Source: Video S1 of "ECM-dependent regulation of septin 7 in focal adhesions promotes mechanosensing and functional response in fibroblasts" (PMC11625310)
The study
The authors use mouse embryonic fibroblasts (MEFs) to ask how the cytoskeletal GTP-binding protein septin-7 (Sept-7) relates to focal adhesions, the integrin-based contacts between cell and extracellular matrix, in different parts of the cell.

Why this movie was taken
It is a live-imaging follow-up to fixed-cell staining. MEFs co-expressing paxillin-mCherry (focal adhesion marker) and Sept-7-YFP were plated on glass coated with 10 µg/mL fibronectin and imaged 4 h after plating by TIRF microscopy, which shows only the cell's lower surface. The view is a zoom of the perinuclear region. Left panel: paxillin, inverted gray (dark = more signal). Right panel: Sept-7, 'fire' colours (blue/purple low, yellow/white high). One frame every 10 s; the printed clock (min:s) runs from 00:00 to 20:00. Scale bar 5 µm.

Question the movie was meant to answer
Where is Sept-7 relative to paxillin-labelled adhesions in this region, and how do both signals behave over time?

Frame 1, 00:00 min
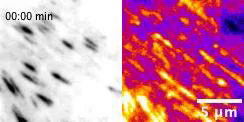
The ventral surface of a spread fibroblast is gripping fibronectin here, through adhesions in which integrins span the membrane and paxillin, a cytoplasmic scaffold, helps couple them to actin and signalling proteins. Myosin II pulling on attached stress fibres normally elongates adhesions along the line of force, while turnover lets the cell remodel its grip. Septins assemble into hetero-oligomers and then filaments that can associate with actin and membrane, and Sept-7 is a core subunit, so its YFP signal reports where these assemblies lie close to the glass. The experiment asks whether Sept-7 sits in, beside or away from adhesions under the cell body, and whether the two change together.

The adhesions are already well formed: paxillin plaques roughly 1–2.5 µm long, some paired, share a diagonal axis that suggests aligned tension. Sept-7 mostly avoids the plaques themselves. Its brightest fibres, some several micrometres long, instead run on from one end of them, the end facing the paxillin-poor side of the field, as at the largest plaque, one of the paired plaques and the isolated plaque above them. Others lie in gaps between plaques. This end-on placement is what septins coating the stress fibre that pulls on an adhesion would give; in NRK epithelial cells Septin2 decorates parts of actin bundles but not vinculin-rich adhesions [PMC535351]. Actin is unlabelled here, so that remains a guess.

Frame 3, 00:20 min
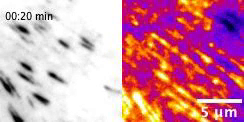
The adhesions keep their paxillin scaffold nearly intact over these 20 s, while the Sept-7 assemblies around them rearrange. Each plaque holds its length, orientation and spacing from its neighbours, including the close pairs. All of them, and the Sept-7 pattern too, move the same way by roughly 0.3–0.4 µm, so this is most likely stage drift or whole-cell movement rather than adhesions sliding individually.

Within that shared frame, a Sept-7 fibre several micrometres long becomes two bright segments separated by a dimmer gap, already forming at 10 s. A nearby curved fibre loses its continuous outline and leaves a brighter spot. Septins could be locally leaving or joining filaments, or parts of a fibre could be lifting out of the thin TIRF layer; these frames cannot separate the two. Because neighbouring plaques do not change in step, Sept-7 remodelling is, at least briefly, uncoupled from paxillin retention. The shared diagonal axis persists, consistent with a stable underlying actin scaffold, though actin remains unseen.

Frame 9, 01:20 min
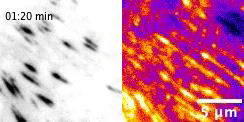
Sept-7 is now consolidating into long fibres between adhesions, so the local breaks seen earlier were only one side of its remodelling. In a largely paxillin-free zone, a thin bridge links separate segments along one line by 00:40. Beside it, patches and puncta become a nearly continuous fibre about 5 µm long by 01:10–01:20, while the diffuse mesh along its flank fades. Septin oligomers may be annealing or being recruited along an actin bundle, which would explain the shared axis, although existing fibres settling closer to the glass would look the same. Toward the nearby Sept-7-poor area, a cluster breaks into faint puncta, so gain and loss occur side by side.

The adhesions keep their shapes and pairings. They shift together by about 0.4 µm, opposite to their first movement, and end almost where they began, as expected if the stage was settling rather than the cell moving. The bright Sept-7 bars at the ends of several plaques also stay in place. Sept-7 is thus reorganised in the gaps between plaques without matching paxillin assembly or loss.

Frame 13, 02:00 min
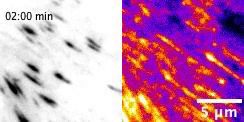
Sept-7 fibres between adhesions prove short-lived: the roughly 5 µm fibre that had just consolidated is already separating at its far end by 01:30, and by 02:00 only three isolated patches remain along its line. The breakup is uneven, with the upper part still largely continuous at 01:40 before a gap opens. The consolidation described earlier was therefore transient.

A parallel fibre just over 1 µm away keeps its bright head, and its thin tail becomes more continuous. The Sept-7 signal dims overall in the last frame, perhaps from a small focus change, but that alone would not spare this neighbour. More likely one assembly lost subunits, fragmented or lifted from the glass locally, while the other stayed better anchored, possibly to actin or membrane.

The paxillin plaques near both fibres persist, again shifting together by only about 0.3 µm. Septin fibre loss thus brings no visible adhesion disassembly within 40 s, though a slower effect remains possible.

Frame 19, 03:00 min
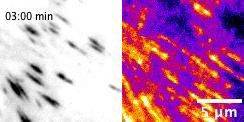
Sept-7 fibres can reform where they broke: the track that had been reduced to isolated patches again carries a beaded fibre about 3.5 µm long. The patches brighten first (02:10–02:20), connect around 02:30–02:40, and remain joined at 03:00, so the earlier loss was reversible. A persistent template, probably an actin bundle, could guide new septin assembly along the same line, although a fibre settling back into the TIRF layer remains possible. In other cells, bleached Septin2 filaments recover in their original shape [PMC535351], so exchange along a fixed track is plausible.

The neighbouring bright-headed fibre loses intensity at its head. The fibre running from the end of one paired plaque loses its far extension by 02:50 but keeps a short stub next to the paxillin, as if septins were better held near the adhesion. The bar at the end of the isolated upper plaque instead dwindles almost completely, while that plaque keeps its paxillin. These unequal changes argue against focus alone.

Most plaques stay put apart from a shared shift of about 0.3–0.4 µm. One adhesion near the reformed fibre gradually pales at its head while its tail lengthens, perhaps an early redistribution of its scaffold, but this single coincidence does not show that septin caused it.

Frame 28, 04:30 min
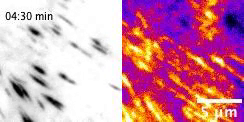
Sept-7 now shows two kinds of assembly: tracks that refill along the shared axis, and irregular clusters that reshape within 10–20 s. The reformed fibre smooths into a continuous line by 03:30, then its far end fades while its middle brightens by 04:20–04:30, so material or TIRF contact is redistributed along a retained track. The neighbour's head recovers by 03:40, so its earlier dimming was temporary; its tail becomes thin and beaded. The stub left at one paired plaque grows again into a fibre several micrometres long, and a thick bar stays against the end of the largest plaque throughout.

Off these tracks, a broad Sept-7 cluster brightens from 03:20 behind the opposite ends of the paired plaques, where paxillin is weak, and persists. Beside the Sept-7-poor area, patches appear, split and coalesce into a zigzag cluster off the axis. Both may lie on membrane or a loose actin mesh rather than a straight bundle.

The adhesion noted earlier continues to pale at its head and lengthen at its tail, approaching the neighbour's Sept-7 head. Septin and adhesion may share one actin bundle end to end, but actin is unseen. Most other plaques persist.

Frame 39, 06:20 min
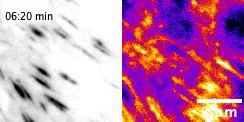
Sept-7 now builds a dense cluster just beyond the plaques' Sept-7-bearing ends, on the paxillin-poor side. From about 05:00 to 06:20 this region rises from roughly 1.2 to 1.6–1.8 times the typical Sept-7 level, which a field-wide focus change cannot explain; local recruitment or membrane settling onto the glass could.

Individual fibres diverge. The bright-headed fibre thins at 04:50, when Sept-7 dims across the field, then regains a continuous tail by 05:10 and a thicker, brighter head by 05:40 that lasts to 06:20. The reformed parallel fibre instead breaks into diffuse beads. The zigzag cluster breaks up, regroups by 05:20, narrows to a strand by 06:00 and partly fades. The largest plaque keeps its Sept-7 bar throughout.

The adhesion approaching the bright head loses its compact paxillin head and becomes a long, faint line whose tail almost meets the septin. A small adhesion on the paxillin-poor side nearly vanishes, whereas the large plaques persist. Scaffold loss thus seems selective for smaller adhesions, probably through turnover or altered tension; the timing does not show that Sept-7 causes it.

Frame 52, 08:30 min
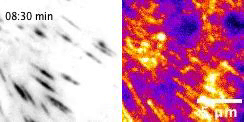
The adhesion that had thinned to a faint line now rebuilds as a smaller plaque. From 07:00 to 07:50 the part nearer the bright-headed Sept-7 fibre condenses into a separate, roughly 2 µm streak, so the earlier scaffold loss was redistribution rather than simple disassembly. By 08:30 it ends close to that fibre's head, consistent with both sharing an unseen actin bundle. The fibre meanwhile thins, and its tail shortens by 08:30. The small adhesion on the paxillin-poor side fades out, and some large plaques become narrower or paler, perhaps from turnover, falling tension or partial bleaching.

Sept-7 stays dense in the cluster beyond the plaques' ends, which becomes branched from 07:00 and repeatedly reconnects with the fragmented fibre; the cluster behind the paired plaques also reshapes. A round Sept-7 spot, about 0.9 µm wide, appears at 07:20 where nothing stood out 10 s earlier, reaches full brightness by 07:30 and persists, overlapping or touching a compact paxillin plaque. Such sudden assembly is an exception to the end-on pattern. Knob- and ring-like septin assemblies form at the membrane of injured HeLa cells [PMC11387490], but nothing here reports injury, and a ring cannot be resolved.

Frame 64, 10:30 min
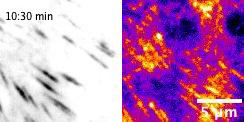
Sept-7 beyond the plaques' ends loosens from a solid cluster into short segments parallel to the adhesion axis from 09:10, yet this region still holds about 1.6 times the typical Sept-7 level at 10:30, so material is mainly rearranged rather than lost. Between the two Sept-7-poor areas, a strand curls into a hook at 09:10, breaks up and regroups, as expected for septins not held on a straight bundle. The bright-headed fibre bends at 09:30, thins by 10:10 and splits in two by 10:30. Field-wide dimming in that frame, from focus or another optical change, may exaggerate the loss but not the changed shapes.

At the largest plaque a Sept-7 bar still abuts the same end, narrower than before, so this attachment outlasts the free fibres by minutes.

The rebuilt paxillin streak extends toward the bright-headed fibre, its tip advancing about 0.6 µm beyond the shared shift, and now lies beside the fibre's remaining head and reaches the gap. Paxillin may be occupying track that septin vacates on a shared actin bundle, though one case cannot show exclusion. The round Sept-7 spot persists, somewhat smaller, while its neighbouring plaque pales and elongates, so their earlier contact does not mean they are maintained together.

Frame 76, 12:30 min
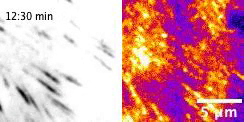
Sept-7 changes places in this interval: the cluster beyond the plaques' ends thins from about 1.6 to about 1.15 times the typical level by 12:30, while the separate cluster behind the paired plaques' opposite ends stays dense. That second cluster forms short parallel bars along the adhesion axis by 11:50, then looks like a broad, very bright mass at 12:30. All Sept-7 brightens in that single frame, including the poor zones, and drops back at 12:40, so focus or another optical change explains much of the mass; its lead over the rest of the field hardly grows.

A steep fibre several micrometres long, gapped at 10:30, is continuous again by 10:50–11:30. It runs from a small adhesion past the flank of the largest plaque rather than over it, as expected for a neighbouring actin bundle. Shorter Sept-7 bars remain off the ends of the largest and paired plaques.

The bright-headed fibre's remaining head is lost by about 10:50–11:10, leaving its far segment, while the rebuilt paxillin streak thins and pales instead of filling the space. This weakens the earlier idea that paxillin takes over track vacated by septin. The round Sept-7 spot shrinks as its neighbouring plaque frays. Most larger plaques persist.

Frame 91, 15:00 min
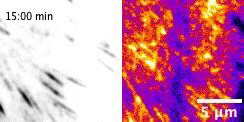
Sept-7 behind the paired plaques condenses from a diffuse mass into bars aligned with the adhesions. The mass shrinks around a small gap by 13:00, forms one thick bar by 13:40, then resolves into two strands by 14:40 that meet at one end. This bar points toward one paired plaque but stops short of it, at the end opposite the one that carried the long Sept-7 fibre earlier. Septins may therefore be coating an actin bundle that continues past both ends of the adhesion; actin remains unseen.

The steep fibre past the largest plaque persists and thickens by 15:00, and a shorter bar remains off that plaque's own end, so straight, adhesion-linked assemblies coexist with the condensing mass.

The round Sept-7 spot stays compact through 14:40, then joins an irregular patch, while its former neighbouring plaque reduces to faint puncta. The spot therefore does not depend on an intact adhesion.

Across the Sept-7-poor lane, another cluster strengthens even when Sept-7 dims elsewhere at 14:10, so focus alone cannot explain it. The large plaques persist; small ones toward the paxillin-poor side pale further, through turnover or bleaching.

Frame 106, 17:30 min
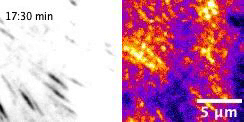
The Sept-7 bars behind the paired plaques merge into one thick bundle about 5 µm long. The mass spreads at 15:20, becomes grainy by 16:20, resolves into parallel strands by 16:30–16:40, then fills in and brightens by 17:30. Its near end almost meets one paired plaque, as expected if septins are bundling along an actin cable in line with this adhesion, though actin is unseen.

On the other side of the plaques, the attachments weaken: the steep fibre past the largest plaque fragments from about 16:20 to a few patches, the bar off that plaque's own end fades toward background, and the Sept-7-poor zone widens around the main plaques. Those plaques keep most of their paxillin, so they do not need a dense septin neighbour over these minutes. Across the lane, Sept-7 bridges two clusters, forms a nearly continuous strand by 17:00, then breaks up within 30 s.

Two thin adhesions near the Sept-7-poor hole shorten or nearly vanish after 15:50, while a blurred one beside the largest plaque sharpens into a narrow streak. Such unequal changes favour local turnover over bleaching alone.

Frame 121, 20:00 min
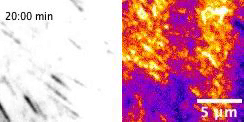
The thick Sept-7 bundle behind the paired plaques proves temporary, opening around gaps by 18:00, keeping one bright strand at 18:40 and breaking into patches by 19:40. Brightening at 20:00 is largely field-wide, so it may overstate recovery. A tapered Sept-7 tip persists at the mass's edge, close to the ends of the paired plaques and still outside them.

Across the lane, the Sept-7 cluster that was already bright changes shape more than amount: it broadens from 18:20, opens into a rough ring at 19:40 and becomes an arch nearly 3 µm wide by 20:00. One foot of the arch lies at the tip of a paxillin plaque that has slid into view, while the rest spans a paxillin-free area. That curvature suggests assembly on membrane or curved actin, neither labelled. Below it, a short bar forms along the adhesion axis.

The paired plaques narrow or pale, while a thin streak across the lane lengthens to over 1 µm. A large plaque nearby stays dark and shifts about 0.5 µm along its own steep axis, but the pair moves only about 0.2 µm, so this displacement is not purely drift; pulling by attached actin is a likely cause. Overall, Sept-7 remodels beside and off the ends of adhesions, faster than the large plaques; causality remains untested.

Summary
Integrin adhesions holding this fibroblast's ventral surface change more slowly than the Sept-7 assemblies around them. At 00:00, paxillin plaques share a diagonal axis with long Sept-7 fibres, many running on from one end of a plaque, probably because both follow actin bundles, which are unlabelled. Fibres in the gaps break by 02:00, and one reforms along its track by 03:00, suggesting a lasting template. Sept-7 bars against the ends of the largest plaques last far longer, for about 10 minutes or more, before thinning. Meanwhile Sept-7 gathers into less aligned clusters: one behind the paired plaques from 03:20, one beyond the plaques' ends from 05:00 to about 10:30, and one across a poor lane after that. The first condenses into a thick bundle at 17:30, and the movie ends with two granular territories separated by the lane.

Several large plaques persist throughout, though many narrow or pale through turnover, falling tension or bleaching. Smaller ones fade or redistribute; one thins by 06:20 and partly rebuilds by 08:30. By 20:00 the strongest plaques sit in a Sept-7-poor zone. Sept-7 therefore appears to be a neighbour of adhesions, steadiest at their ends, and not a fixed component of them.

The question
The movie answers this partly. Sept-7 is low inside plaques (about 0.8 times the typical level, averaged over six tracked plaques), near typical at their flanks (1.0), and raised just beyond one end (1.4, and up to 2.3 at the largest plaque early on). So it lies mainly end-on and in gaps, not over adhesions. This resembles Septin2, which decorates actin bundles but not vinculin-rich adhesions in NRK epithelial cells [PMC535351]. Exceptions exist: a round spot touches a plaque at 07:30, and faint paxillin streaks fall within Sept-7-rich areas at 20:00. Over one minute the aligned paxillin pattern is nearly unchanged (correlation 0.97), while Sept-7 changes more (0.80, part of it noise). When a plaque loses its Sept-7 bar, as one does at 02:00–03:00, its paxillin lasts for minutes. Separate panels whose registration cannot be checked, a thin TIRF layer and field-wide intensity changes limit precise overlap, and without perturbation the movie cannot show cause. No cell edge enters this field, unlike the companion movie, which fits the perinuclear region without proving it.

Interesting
1. Sept-7 changes from long aligned fibres (00:00–02:00) to granular territories (12:30–20:00), while large plaques stay aligned. Septins may move from actin bundles to membrane or a loose actin mesh. The change is clear, its cause unknown. Test: image actin and a membrane marker alongside Sept-7, with mild actin disruption.

2. Plaques that can be followed end roughly 2–3.5 µm from their starting positions, at 0.1–0.2 µm per minute, with unequal distances. After 10:30, the largest plaque moves along its own axis, toward the end that carries Sept-7, and early on its Sept-7 bar keeps pace with it. Drift alone would move all equally, so some adhesions probably slide or treadmill under tension. Confidence is moderate, because drift is not independently measured and the plaques change shape. Test: track them against fiducial beads on the glass, with traction measurements and myosin inhibition.

3. Sept-7 forms curved or round structures: a spot that appears within about 20 s (07:20), a hook (09:10), a rough ring (19:40) and an arch (20:00). Septin2 forms O- and C-shaped rings when actin is disrupted [PMC535351], so these could be septins released from bundles or on curved membrane. The shapes are visible; the mechanism is a guess. Test: super-resolution or correlative electron microscopy with membrane and actin labels.

